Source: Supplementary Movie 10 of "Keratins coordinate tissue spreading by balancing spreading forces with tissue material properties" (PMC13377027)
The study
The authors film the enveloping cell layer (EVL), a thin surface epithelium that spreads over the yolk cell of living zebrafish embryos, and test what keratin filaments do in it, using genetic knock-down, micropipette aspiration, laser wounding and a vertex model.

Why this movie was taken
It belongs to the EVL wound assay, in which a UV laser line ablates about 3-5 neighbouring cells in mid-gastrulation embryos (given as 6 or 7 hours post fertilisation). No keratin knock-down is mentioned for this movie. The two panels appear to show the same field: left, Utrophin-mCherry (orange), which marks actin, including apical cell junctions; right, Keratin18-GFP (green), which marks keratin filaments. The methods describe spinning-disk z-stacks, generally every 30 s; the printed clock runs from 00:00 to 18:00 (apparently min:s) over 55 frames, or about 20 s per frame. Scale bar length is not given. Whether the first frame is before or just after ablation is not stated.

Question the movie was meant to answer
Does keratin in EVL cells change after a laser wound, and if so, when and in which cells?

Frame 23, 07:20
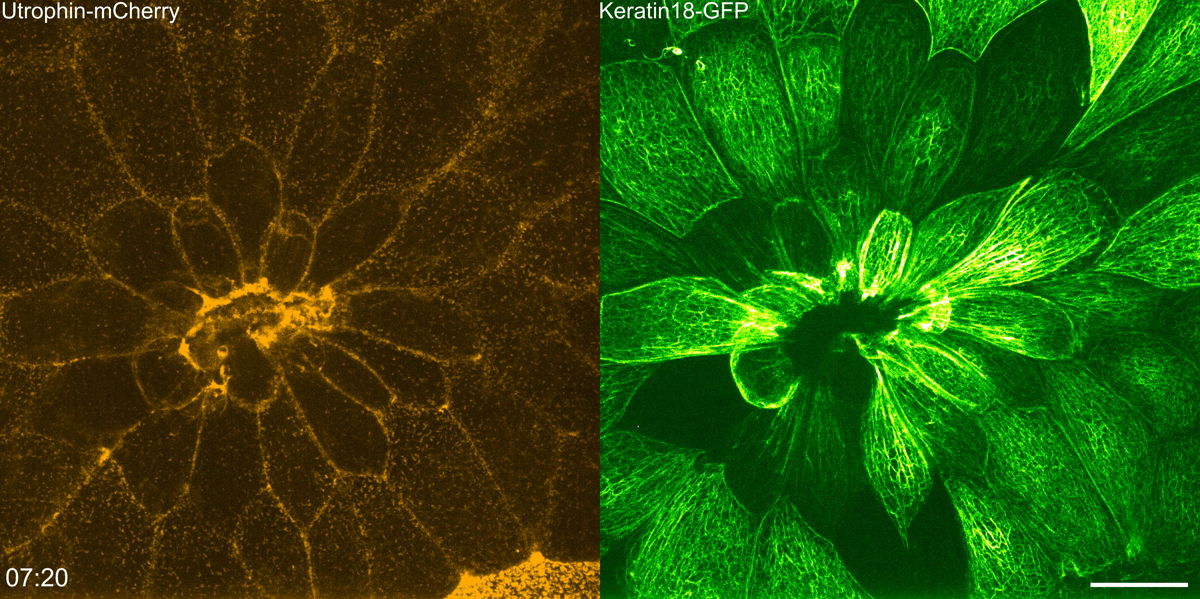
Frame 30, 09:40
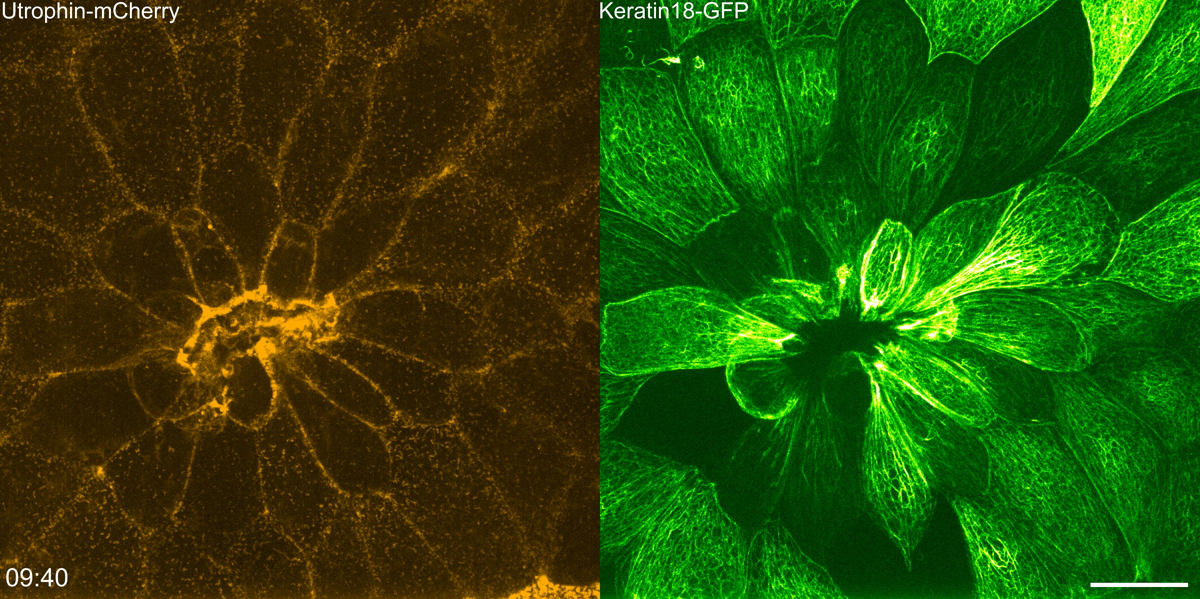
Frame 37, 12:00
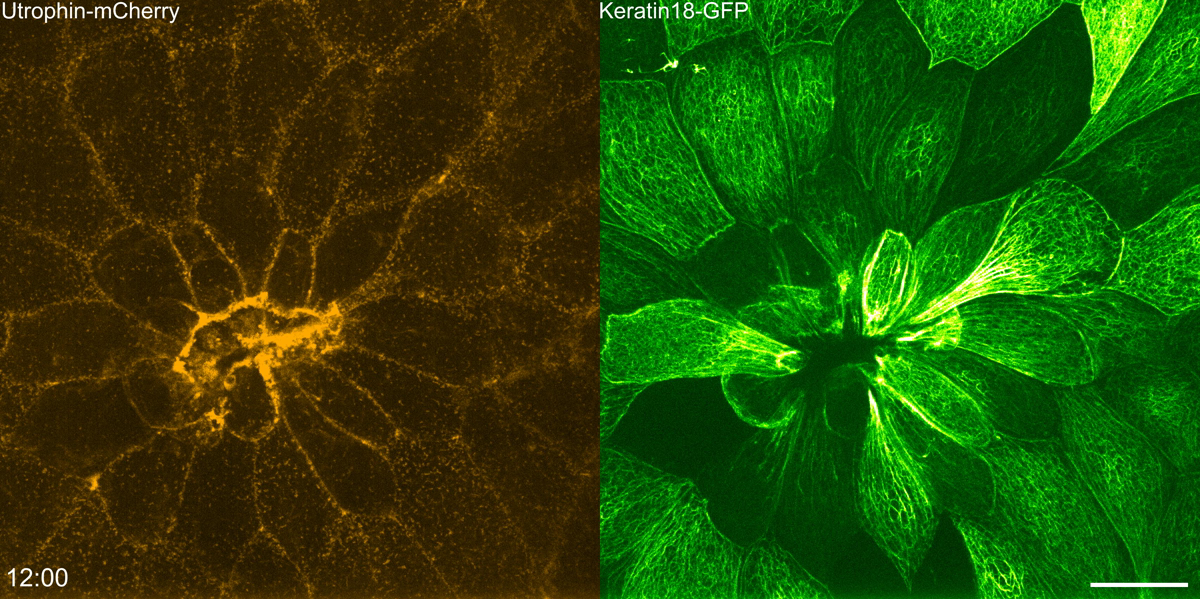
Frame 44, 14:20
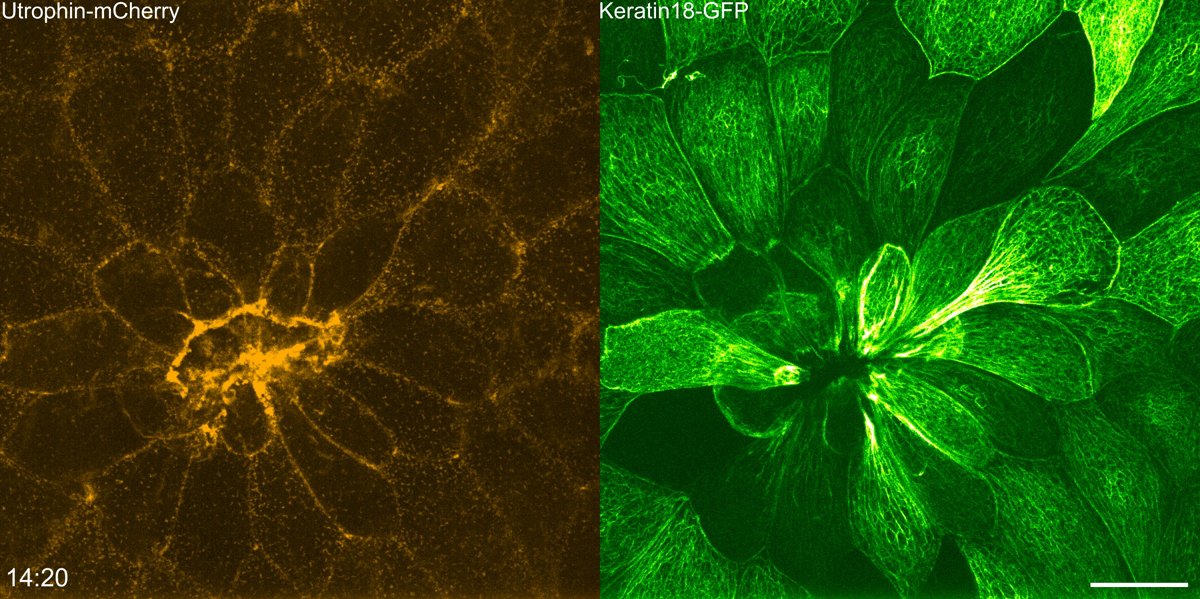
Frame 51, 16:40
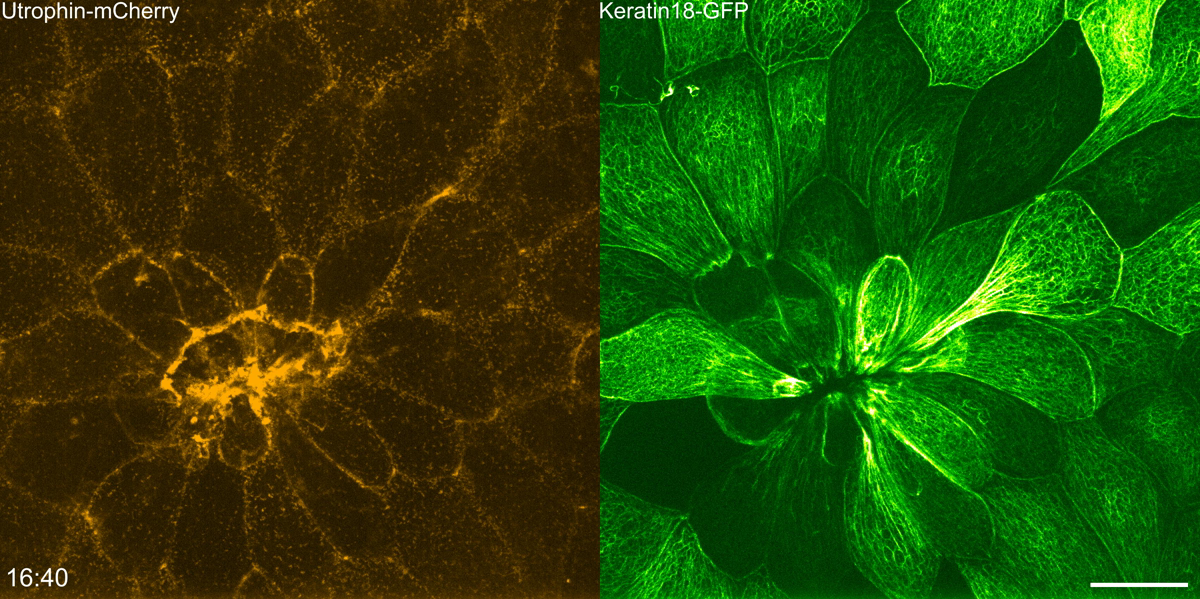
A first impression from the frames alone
Keratin-filled cell fronts overtake the upper actin strand, while the actin loop lengthens instead of closing. Seen: from about 07:00 a weaker Utrophin edge leaves the upper strand. Upper-cell keratin then moves well past the strand, and by 18:00 only a thin branched keratin-free seam remains although the Utrophin loop is still open and slightly longer. Established: epithelial wounds are often closed by a shortening actomyosin ring, sometimes with protrusions. Inference: the strand may be an abandoned cortex of cut cells, or a junctional ring at another depth, while basal or apical protrusions do the sealing. Actin loop size would then misreport wound size, which matters wherever ring length is used to score closure.

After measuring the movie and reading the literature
Wound's actin cable is left behind during closure
In one filmed zebrafish embryo skin wound, one side of the actin ring falls behind about seven minutes after wounding while keratin-filled cells slide past it toward the other side, so the ring outline grows although the gap is closing; a second, keratin-depleted wound shows a similar split in actin.

The deciding test, a side view through strand and fronts, cannot be made from these panels. What follows is therefore geometry in one wound with keratin visible, plus one keratin-morphant wound seen in actin only.

An epithelial purse string is usually pictured as the edge of the hole: as it shortens, the hole shrinks. Here cut cells are first squeezed against a thick actin arc. By frame 16 (05:00), after a change in imaged depth, the margin is a compact actin loop with keratin-bearing cells around it.

From about frame 22 a second actin ridge lies below the upper strand. The clean three-ridge sequence is at one of four profiled positions, where separation grows from 3.9 to 14 um; all four end with a strand and a separate lower ridge. Columns with keratin just below the strand rise from 24 of 126 to 119 of 126 by frame 40; by eye, four of four upper cells extend past it. The area between strand and seam grows 1.76-fold while its keratin-dark area falls from 2894 to 1216 px. So the loop outline misreports the keratin gap in this wound. Two limits: the strand itself lengthens only about 5%, and the gap is not fully closed, reopening slightly after frame 49.

Keratin below the strand outruns it in 21 of 21 columns, and keratin 50 px above in 20 of 21. Immediately above, only 13 of 21 do; on the left keratin travels with the strand, and distant upper-right tissue moves about as far as the strand.

In the Movie 11 morphant, two or more lower ridges appear in 13 of 16 columns at frame 36 against 3 of 16 at frame 20, while the outline grows 56%. Normal keratin levels were not needed in that one embryo. The Movie 11 control is the Movie 10 embryo.

What the strand is remains inferred. I favour the old cable of living cells, overtaken by their own front at another level (0.55): borders still meet it and its junction points track stably. Cortex of extruding cells is close behind (0.33): extrusion is reported and bright remnants move with the strand.

The paper plots wound area only to 5 min; Fig. 6 and Supplementary Fig. 4 show no such phase. The nearest opened paper, on MDCK extrusion, shows basal sealing ahead of a partial apical cable. New here is the setting, the one-sidedness and the enlarging outline, with a practical caution against using the late actin outline as the wound.

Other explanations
A (about 0.33): the strand is cortex or debris of cut, extruding cells lying on the epithelium. For: ablation is set to cause delamination and the text reports extrusion; crushed cut cells form a bright rim against the arc at frames 3-8; keratin-bright remnants on the left move with the strand; cells slide past it in 21 of 21 columns below. Against: borders still meet it at frame 55; the clean morphant split.
B (about 0.07): epiboly or elastic stretching alone. For: lower tissue moves further than upper; far upper-right tissue moves about as far as the strand. Against: the dark area shrinks; nearby tissue both above (20 of 21 columns at -50 px) and below moves further than the strand; a new ridge appears.
C (about 0.05): refocus, bleaching or registration. The depth change precedes the split; bleaching is small (frame means). It remains open for the morphant step near frame 37.

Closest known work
Nearest: PMC7810754 (opened, passages). MDCK extrusion: basal lamellipodia seal beneath the dying cell before the partial, non-uniform apico-lateral cable closes. Same: front and cable are separate structures, so cable size is not gap size. Left as new here: a multi-cell wound in the EVL of a living embryo, one-sided cable lag, an outline that enlarges, keratin crossing the cable.
PMC3820245 (opened, passages): Xenopus embryo; cable contraction then protrusions and zippering. Differs: protrusions are described at the wound edge, over about an hour; no cable left behind in passages read.
PMC5735930 (opened, passages): Clytia; crawling, zippering, then contraction, the reverse order.
PMC5665469 (opened, passages): EVL extrusion after laser damage, presented as ring contraction; same tissue.
PMC6224566 (abstract only): vSrc extrusion in early zebrafish epithelium, ring splits basal from apical cell parts.
Nine searches found no report of a one-sided cable split in EVL wounds; this covers open PMC titles and abstracts only.

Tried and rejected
Whole-component thresholding of the control loop merged with neighbouring borders and was not used. Keratin thresholds 42-58 lay below background and were redone at 72-90. Keratin-run lengths after frame 43 saturate or follow dim left cells. Morphant tissue tracks were noisy (NCC about 0.4-0.9), so no lag is claimed there; the attempted shift check at frames 36-38 was also weak in places (NCC 0.43-0.81). Movie 11 control rejected as a repeat. My earlier claims that the strand lags all surrounding tissue and that the split is equally clear at three positions were too wide and are withdrawn.

